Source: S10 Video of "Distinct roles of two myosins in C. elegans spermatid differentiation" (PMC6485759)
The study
The authors dissect spermatocytes from male worms, culture them on a slide and film them live. Secondary spermatocytes go through meiosis II to give haploid spermatids, and unwanted cell contents are left in a residual body. The authors test what two actin-based motors, myosin II and myosin VI, do in this process.

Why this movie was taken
It follows myosin II in cells that lack myosin VI function. Two connected secondary spermatocytes come from a spe-15(hc75);him-5(e1490) male; spe-15 encodes myosin VI and hc75 is a premature stop, while him-5 is the control background, used because it yields many males. Green is NMY-2::GFP, the tagged heavy chain of non-muscle myosin II. Panels: left, transmitted light; middle, NMY-2::GFP; right, the two merged (green looks dimmer or more selective here than in the middle panel). One image per minute for about 39 min at 20°C; the printed clock reads hours:minutes:seconds. Scale bar 5 µm.

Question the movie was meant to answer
Without myosin VI, where is myosin II over time, and how do the cells change shape?

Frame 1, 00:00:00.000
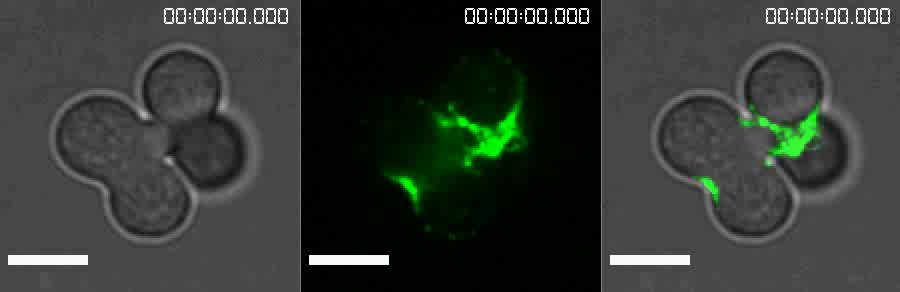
Two sister secondary spermatocytes, still joined after meiosis I, are already dividing in meiosis II, giving four lobes as the prospective haploid spermatids. In *C. elegans* this division is normally left incomplete. In earlier work, myosin II drives that incomplete furrow and is thought to power residual-body expansion, while myosin VI forms a ring between spermatid and residual body that pinches them apart (PMC8021524). In control cells from the same study, myosin II spreads from the furrows around the cortex of the swelling residual body and leaves the spermatids essentially bare. With myosin VI function missing, the movie asks where myosin II goes and how far the cells get.

At the start, myosin II is strongly concentrated at division sites rather than around the whole cortex. In one spermatocyte, NMY-2::GFP forms a compact crescent at the outer notch between two lobes whose cytoplasm still looks broadly continuous, consistent with a one-sided, still-shallow furrow. In its sister, a larger, branching, clumpy NMY-2 band lies between two rounder, nearly separated lobes, so this furrow is probably further along, although one lobe lies out of focus and overlap may exaggerate the separation. The polar cortex carries only faint signal and specks. No distinct residual body is evident yet, though a small bulge sits where the two spermatocytes meet.

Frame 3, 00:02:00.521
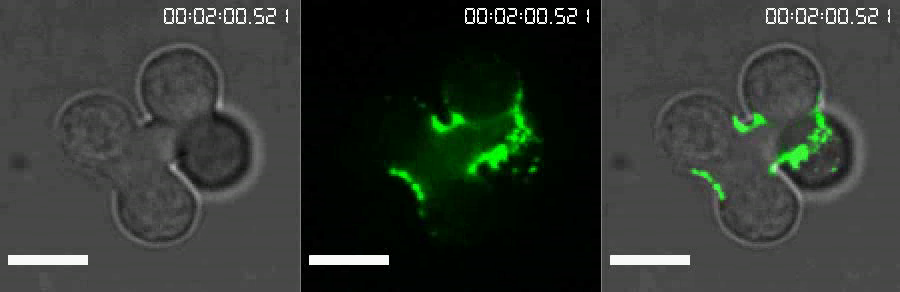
Myosin II is starting to leave its compact furrow accumulations and spread along neighbouring cortex, so this first redistribution apparently does not require myosin VI. In the spermatocyte with the shallow furrow, the NMY-2 crescent lengthens and thins minute by minute while the notch stays open, suggesting that the contractile band is spreading rather than closing a ring. In its sister, the branching band opens: one part becomes a cup at the notch facing the other spermatocyte, while the rest lines the inner side of the out-of-focus lobe, with specks beyond it. Only faint signal now bridges the two parts.

NMY-2 therefore partly borders a central cytoplasmic region connecting the lobes, probably where residual cytoplasm will collect, though no distinct residual body has formed. Cortical flow or local disassembly and reassembly could both explain this. The cup sharpens mainly in the last minute, when focus also shifts, so its sudden appearance and the left lobe's apparent rounding are less certain than the crescent's steady spread.

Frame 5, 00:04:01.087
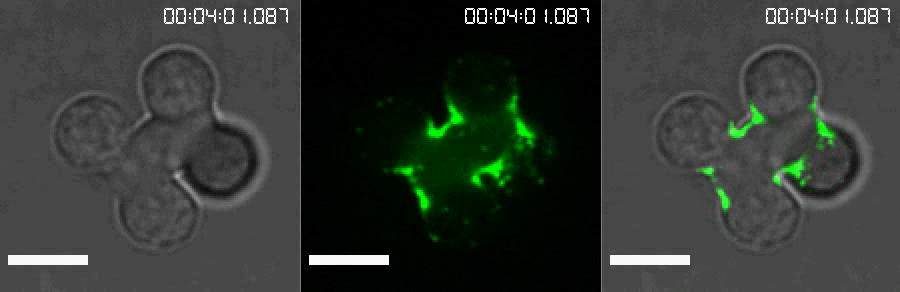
Myosin II is dividing each furrow accumulation between the necks of the neighbouring lobes, so this partitioning proceeds without myosin VI. The NMY-2 crescent, which had seemed to spread evenly, thins in the middle and gathers at two spots, one at each lobe's base. The cup likewise becomes two foci joined by a thin strand as the cortex between them lengthens and its notch flattens. Along the inner side of the out-of-focus lobe, the band breaks within the first minute, leaving a cluster at either edge of the neck; part of that gap may reflect a change in optical section.

NMY-2 now marks all four notches around a shared, broadening centre that carries more diffuse signal than the lobes. This is probably the beginning of residual-body swelling, with furrows relaxing rather than completing cytokinesis. Contractile cortex pulling apart or pressure from the centre could both separate the foci. The lobes remain broadly connected, and polar cortex holds only specks, so little myosin has reached the poles yet.

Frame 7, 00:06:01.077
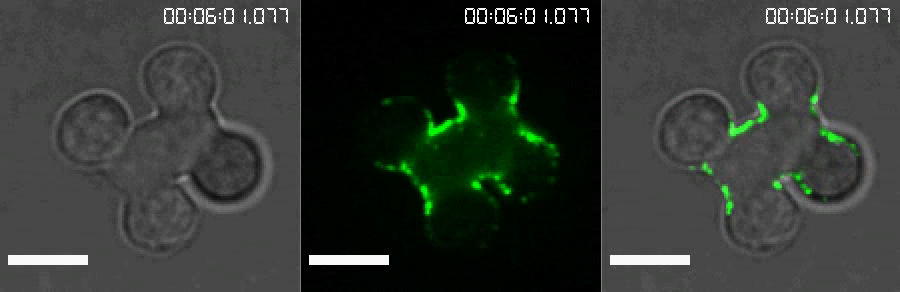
Myosin II is now advancing from the notches onto the sides of the spermatid lobes. In control cells from the same study, myosin II at a similar stage runs along the residual-body cortex and sends only short, transient spikes onto the spermatids, so this could be the start of misplacement without myosin VI, although it is early to tell the two apart. Spread goes furthest on the lobe that began out of focus. There, the NMY-2 patch at one edge of the neck extends into a string of beads along the outer cortex by 5 min, and at the opposite edge the compact bar bends into an arm along the lobe during the following minute. Beads also trail onto the cortex of the left lobe, where the polar signal is only slightly stronger.

The spread is uneven: NMY-2 remains dense along the centre's edge between the left and top lobes, as it does on the equivalent cortex of control cells. Cortical flow probably carries the clusters poleward, though local assembly could also make these strings.

The centre keeps its diffuse signal and broad connections to the lobes, with no clear further swelling and no lobe pinching off. The left lobe's sharper outline may reflect focus rather than new constriction.

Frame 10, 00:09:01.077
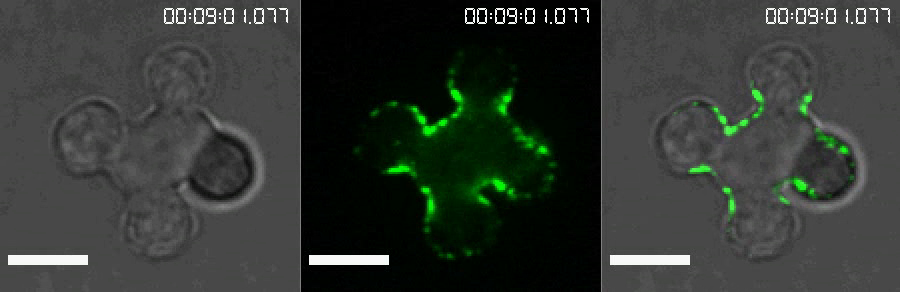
Myosin II now collects on the polar cortex of the spermatid lobes. In control cells from the same study the spermatids carry essentially no myosin II clusters as the residual body forms, so this looks like misplacement rather than a normal step that can do without myosin VI. NMY-2 beads form an arc over the left lobe, and the few specks at the bottom lobe's pole brighten and multiply from 7 min. By 9 min beads outline much of the right lobe, although its scattered 7-min beads may reflect an optical section grazing the surface. The bottom lobe's polar beads appear while its sides remain faint, and a few specks sat there from the start, so local assembly probably contributes alongside any cortical flow; myosin arriving from another plane is also possible.

The dense bar between the left and top lobes thins and breaks into beads, so this cortex, which stays myosin-lined in controls, is beginning to lose its clusters. Clusters still persist at the necks. The top lobe's neck narrows modestly, perhaps through remaining contractility, although focus drifts. The centre retains diffuse NMY-2 and open connections to the lobes, without clear budding.

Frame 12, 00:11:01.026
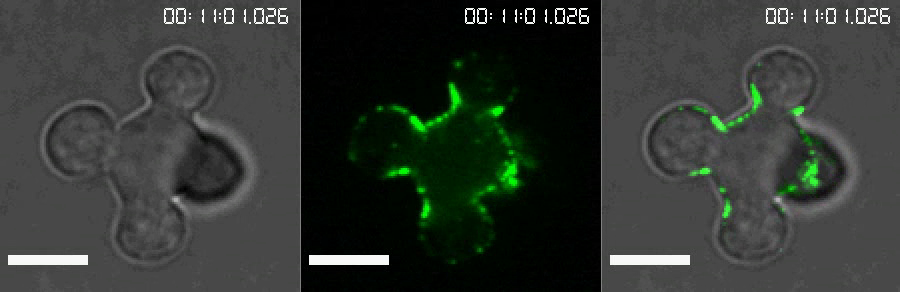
Myosin II is rearranging most strongly on the out-of-focus right lobe, while the other lobes keep both neck clusters and polar beads. At 9 min NMY-2 beads trace that lobe's outline; by 10 min they crowd closer to its base, and by 11 min a bulky clump and a beaded line lie between it and the centre, with only blurred signal beyond. The lobe's silhouette also tapers from round to pointed. Retraction and coalescence of contractile cortex could do this, but the lobe probably tilted or shifted out of plane, so that the section now cuts across cortex near its base; this is not evidence of a closed neck.

Elsewhere, poleward spread is uneven: on the left lobe NMY-2 now traces the cortex farther round the pole, while the bottom lobe's polar beads become sparser. The strand between the left and top necks thins while bars persist at its ends, suggesting continued loss of clusters from the centre's cortex. The top neck narrows slightly more, but no lobe detaches and the centre does not clearly swell.

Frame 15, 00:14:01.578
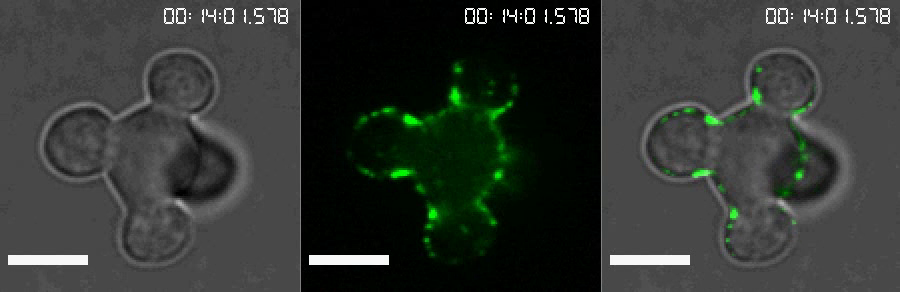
Myosin II keeps moving from the necks onto the lobes, the opposite of control cells, where it settles around the residual body instead. At the top lobe's right neck, the compact NMY-2 spot draws out into an arm along the lobe's side, and beads line more of both sides of the bottom lobe. The strand between the left and top necks fades further, while dense clusters persist at the necks and the poles stay sparsely marked.

The centre is filling out modestly: its edge between the left and top lobes straightens, and by 14 min a curved margin shows across the out-of-focus lobe. This is probably early residual-body swelling, perhaps driven by cytoplasm pressed out of the lobes, although that lobe may also be slipping behind the centre. Its NMY-2 clump compacts, flattens into a line by 13 min, then leaves a few beads; disassembly, spreading or loss from the optical section could explain this. No lobe detaches.

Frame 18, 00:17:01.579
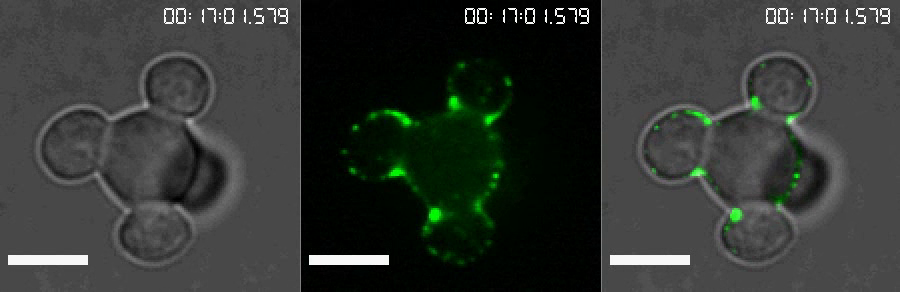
The residual body is now taking shape between the spermatids, so its early swelling does not require myosin VI. The centre's edge between the left and bottom lobes bows outward, and its whole outline becomes rounder, about 6.4 µm across. Over the same three minutes, NMY-2 fades almost completely from the edge between the left and top lobes and thins to a faint line between the left and bottom lobes. In control cells the residual body rounds with beads of myosin II all around its rim, so this myosin-poor cortex is the abnormal feature. That the body swells anyway suggests it does not need a dense myosin coat at this point; pressure from the contracting lobes could fill it.

Myosin II is meanwhile kept on the spermatid side. At the left lobe's upper neck, the compact cluster and nearby beads join by 17 min into a continuous arc along the lobe, while the bottom lobe's left cluster rounds into a dense spot. Beads persist where the centre overlaps the out-of-focus lobe, so loss from the residual-body rim is uneven.

The bottom lobe shortens and widens, perhaps pushed by the swelling centre or tilted. Smoother boundaries cross the left and bottom necks, but these could be refraction or an organelle border rather than new membrane. No lobe detaches.

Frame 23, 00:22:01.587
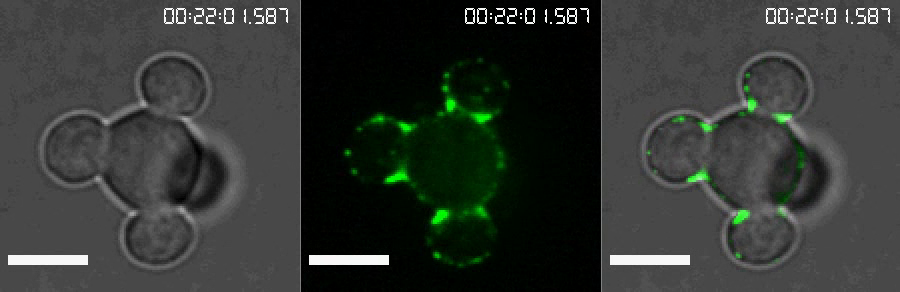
The spermatids and residual body are becoming more distinct spheres, so without myosin VI the cells still get as far as a well-formed bud stage. The residual body rounds up, and the bottom lobe, which had flattened, regains a nearly circular outline by 22 min on a slightly narrower base.

Myosin II is reorganizing at the necks. From 19 to 21 min the compact NMY-2 clusters become wedges, with one arm along the spermatid and another pointing into the neck, while faint signal spans parts of the top, left and bottom necks. The paired foci at the top and bottom necks draw about 0.4 µm closer, to roughly 2.1 and 2.5 µm apart. This could be cortex turning inward at each neck, with residual contractility narrowing it, or the section may catch neck cortex above or below; it does not show closure.

The left lobe's continuous arc breaks back into beads within two minutes, so that joining was transient. Poleward spread remains partial, with the necks brightest. A few beads remain on the residual body between the left and bottom lobes, far fewer than line the rim in control cells. No lobe detaches.

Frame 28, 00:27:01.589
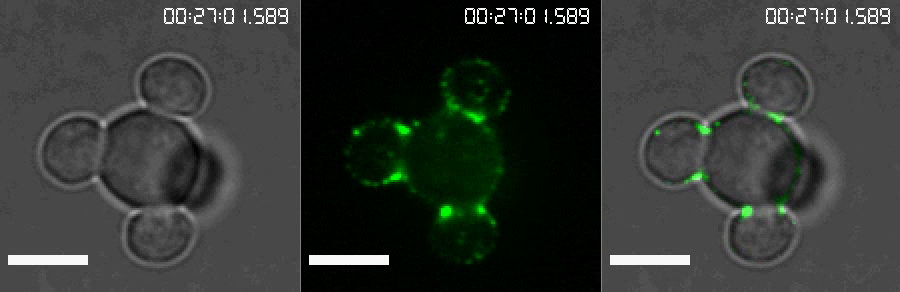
The spermatids and residual body now hold the bud stage, with none of the three in-focus spermatids detaching, while myosin II reorganizes differently at each neck. At the bottom neck, the NMY-2 wedges condense into two round foci that sit slightly closer together. This fits weak contraction around a still-open neck, though a small tilt could also bring them closer. At the top neck, the left cluster shrinks from about 25 min, and by 27 min a nearly continuous band spans the base. Myosin may be spreading around that neck, or the section may be catching its near surface; it does not establish closure.

Poleward movement continues weakly: on the left lobe, a bright NMY-2 bead already lying free of the upper neck cluster shifts farther along the cortex after 24 min, while the cluster stays put. The residual body keeps its size and its diffuse signal, and loses some rim beads. Attachment alone is not yet abnormal: in control cells from the same study the first spermatid comes free roughly 30 to 40 min after the furrows form.

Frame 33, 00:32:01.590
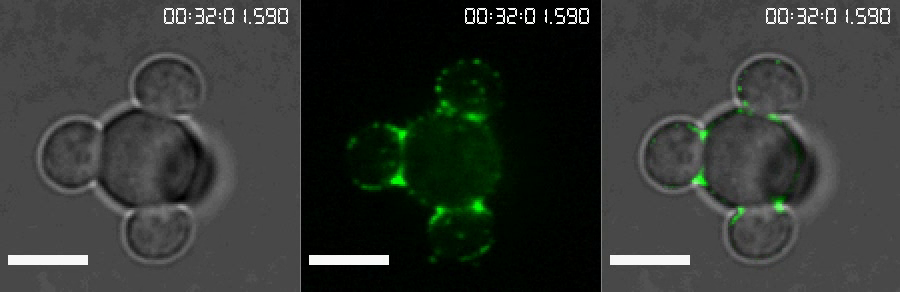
Without myosin VI, the spermatids stay attached while myosin II spreads from the necks in bursts. At the bottom neck, the dense left NMY-2 focus shrinks from 29 min. By 31 to 32 min a short streak runs from it along the spermatid, and more beads line that lobe, consistent with clusters being drawn out along the cortex, or with local disassembly and reassembly. In the last minute, arms also lengthen along the left spermatid from both of its neck clusters.

Faint NMY-2 lines now join the paired clusters across the left and bottom necks, clearest from 30 min. Myosin may line an ingrowing boundary, or the section may catch the neck's near surface. No neck narrows. Instead the cell outlines at all three visible necks begin to widen, from about 3.5 to 3.8 µm at the left neck, 3.1 to 3.4 µm at the bottom and 2.9 to 3.2 µm at the top, so the weak contraction suggested earlier did not continue. The top neck's band also breaks up, so it was not a lasting ring. The residual body keeps its size and a few rim beads, while the fourth spermatid shows less beside it. Myosin II persisting at the necks is not producing timely separation.

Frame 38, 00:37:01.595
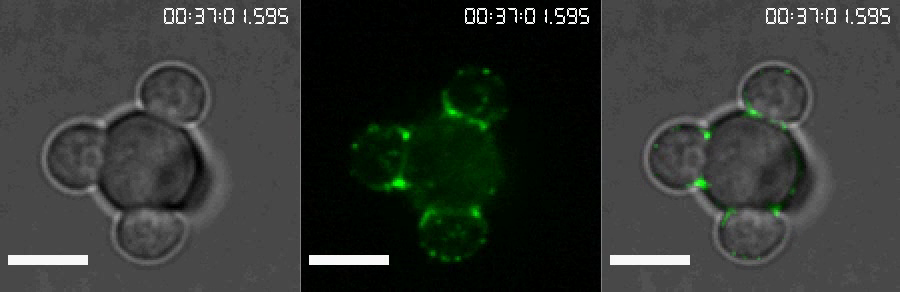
Without myosin VI, the spermatids stay joined to the residual body, and all three visible necks are now relaxing. Their outlines widen together over these five minutes, from about 3.8 to 4.2 µm at the left neck, 3.4 to 4.0 µm at the bottom and 3.2 to 3.6 µm at the top, and the left and top spermatids' poles draw about 0.3 µm closer to the residual body. The bottom neck's two NMY-2 foci also move apart as that spermatid shortens and broadens. The necks may be reopening so that the buds regress, or the spermatids may be flattening against the residual body; a slow focal change could add to the effect. The fourth spermatid shrinks to a thin crescent beside the residual body, perhaps slipping behind it or being drawn in.

Myosin II still spans the neck planes. The top neck's broken band re-forms as a continuous line from about 34 min and lasts through 37 min while its left cluster brightens, so myosin can reassemble there. The left neck's line peaks near 34 min, then fades. Neither is accompanied by narrowing, so myosin here may line a boundary without effective contraction, although a section through the neck's near surface remains possible.

Poleward spread continues unevenly: the bottom neck's left cluster again draws out along its spermatid, while the left spermatid's arms break into beads. More beads over both spermatids' faces could reflect spread or a shifted optical plane.

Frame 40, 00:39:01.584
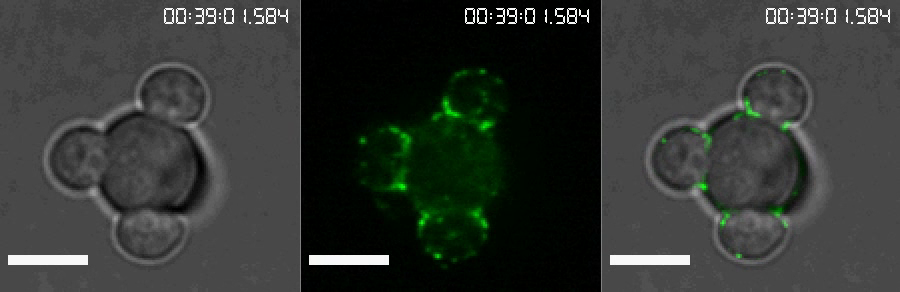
Myosin II keeps leaving the necks for the spermatid cortex without freeing any of the three visible spermatids, so the movie ends with them still attached. At the bottom neck, the right NMY-2 focus, compact until now, stretches along the spermatid by 38 min and splits into beads by 39 min, matching the earlier spread on the left side. At the left neck, the upper focus opens in the last minute into an arc running onto the spermatid and partly across the neck.

The top neck's line persists through 38 min, then breaks again, so myosin assembly there is reversible and produces no lasting ring. A short arm also points along the residual body, so not every cluster goes to the spermatids. A focal shift may exaggerate these last-minute changes.

The bottom neck goes on widening, to about 4.3 µm, while the other two hold the wide bases reached earlier. Buds therefore form without myosin VI function but do not tighten their necks. In control cells from the same study the first spermatid comes free roughly 30 to 40 min after furrowing, so attachment at 39 min is only borderline late; widening necks are the stronger sign that separation is failing, which fits the known role of myosin VI in this final cut (PMC8021524).

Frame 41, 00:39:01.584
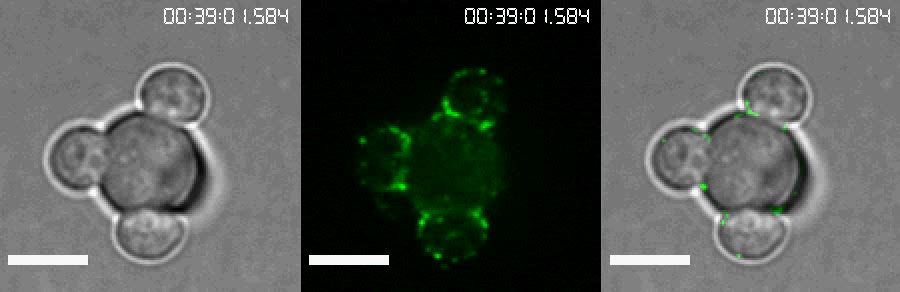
The cells have not visibly changed, because this frame shows the same moment as the last, with an identical clock, outlines and NMY-2 pattern. The lighter cells and weaker merged signal reflect a display change, not a loss of myosin II.

The endpoint therefore stands: without myosin VI function, myosin II is densest at the necks and beaded over the spermatid cortex, while the residual body keeps mostly diffuse signal with a few rim beads. This is nearly the reverse of control cells, where myosin II rings the residual body and the spermatids are bare. Three spermatids remain visibly attached on broad bases; the fourth is out of focus beside or behind the residual body and its neck cannot be judged.

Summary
Meiosis II in *C. elegans* spermatocytes makes connected spermatids, which then bud from a shared residual body. Here myosin II starts in the furrows: at 0 min NMY-2::GFP forms a crescent in one spermatocyte and a branching band in its sister. By 4 min each accumulation has split toward the necks of neighbouring lobes, as the cortex between them lengthens and the furrows open rather than close. Beads reach the lobes' sides by 6 min and thicken on polar cortex between 7 and 9 min, probably through cortical flow with some local assembly. From 14 to 17 min the centre rounds into a residual body while its rim loses myosin clusters, and by 22 min distinct buds surround it. Two necks narrow slightly until about 24 min. From about 27 min all three visible necks widen, by roughly a fifth to two fifths, and the spermatids sit lower on the residual body. Myosin II keeps shifting between necks and spermatid cortex, and lines come and go across the necks without lasting narrowing. At 39 min three spermatids are visibly attached; the fourth, out of focus, cannot be judged.

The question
Largely answered for these cells. Without myosin VI, myosin II leaves the furrows (0 and 6 min), gathers at the necks, and spreads as beads over the spermatids (17, 32 and 39 min), while the residual-body rim keeps few clusters. About 70 to 80% of the bright NMY-2 signal lies at the necks after 15 min, about 15 to 20% on the spermatids, and under 10% on the free residual-body rim from 17 min. Two control movies of the same study show the opposite: myosin II rings the residual body and spermatids are bare. So myosin VI appears to be needed to keep myosin II off the spermatids, directly or through the actin that both motors use. The cells go from open lobes (6 min) to rounded buds (17 min), then their necks widen (27 to 39 min). Attachment at 39 min is not decisive, because control spermatids first come free about 30 to 40 min after furrowing; but another spe-15 mutant filmed for 2 h released no visible spermatids and ended as one rounded body. More cells, rescue of spe-15 and longer filming are needed.

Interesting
1. Myosin II is beaded, and continuous arcs form and break up, as on the left spermatid from 17 to 22 min. Control residual bodies carry similar beads, so the beading is normal and the place is not. Flow or local assembly could put the beads on spermatids. Faster volume imaging with an actin marker, plus photobleaching, could test this.

2. Diffuse NMY-2 is stronger in the centre than in the lobes from about 4 min, as in controls, but the difference shrinks late in the movie. Sorting of unassembled myosin may be incomplete, or out-of-focus beads may brighten the spermatids. Confidence is moderate. A soluble fluorescent protein would control for thickness, and photobleaching would measure mobility.

3. NMY-2 lines span the necks most clearly at 30 to 37 min, exactly while the necks widen. In controls myosin VI occupies this boundary. Myosin II may gather there without contracting effectively, the spermatids may be spreading against the residual body, or a slow tilt may widen the section. Confidence is low to moderate. Three-dimensional membrane imaging would reveal openness, cytoplasmic photoactivation would test continuity, and laser cuts would measure tension.

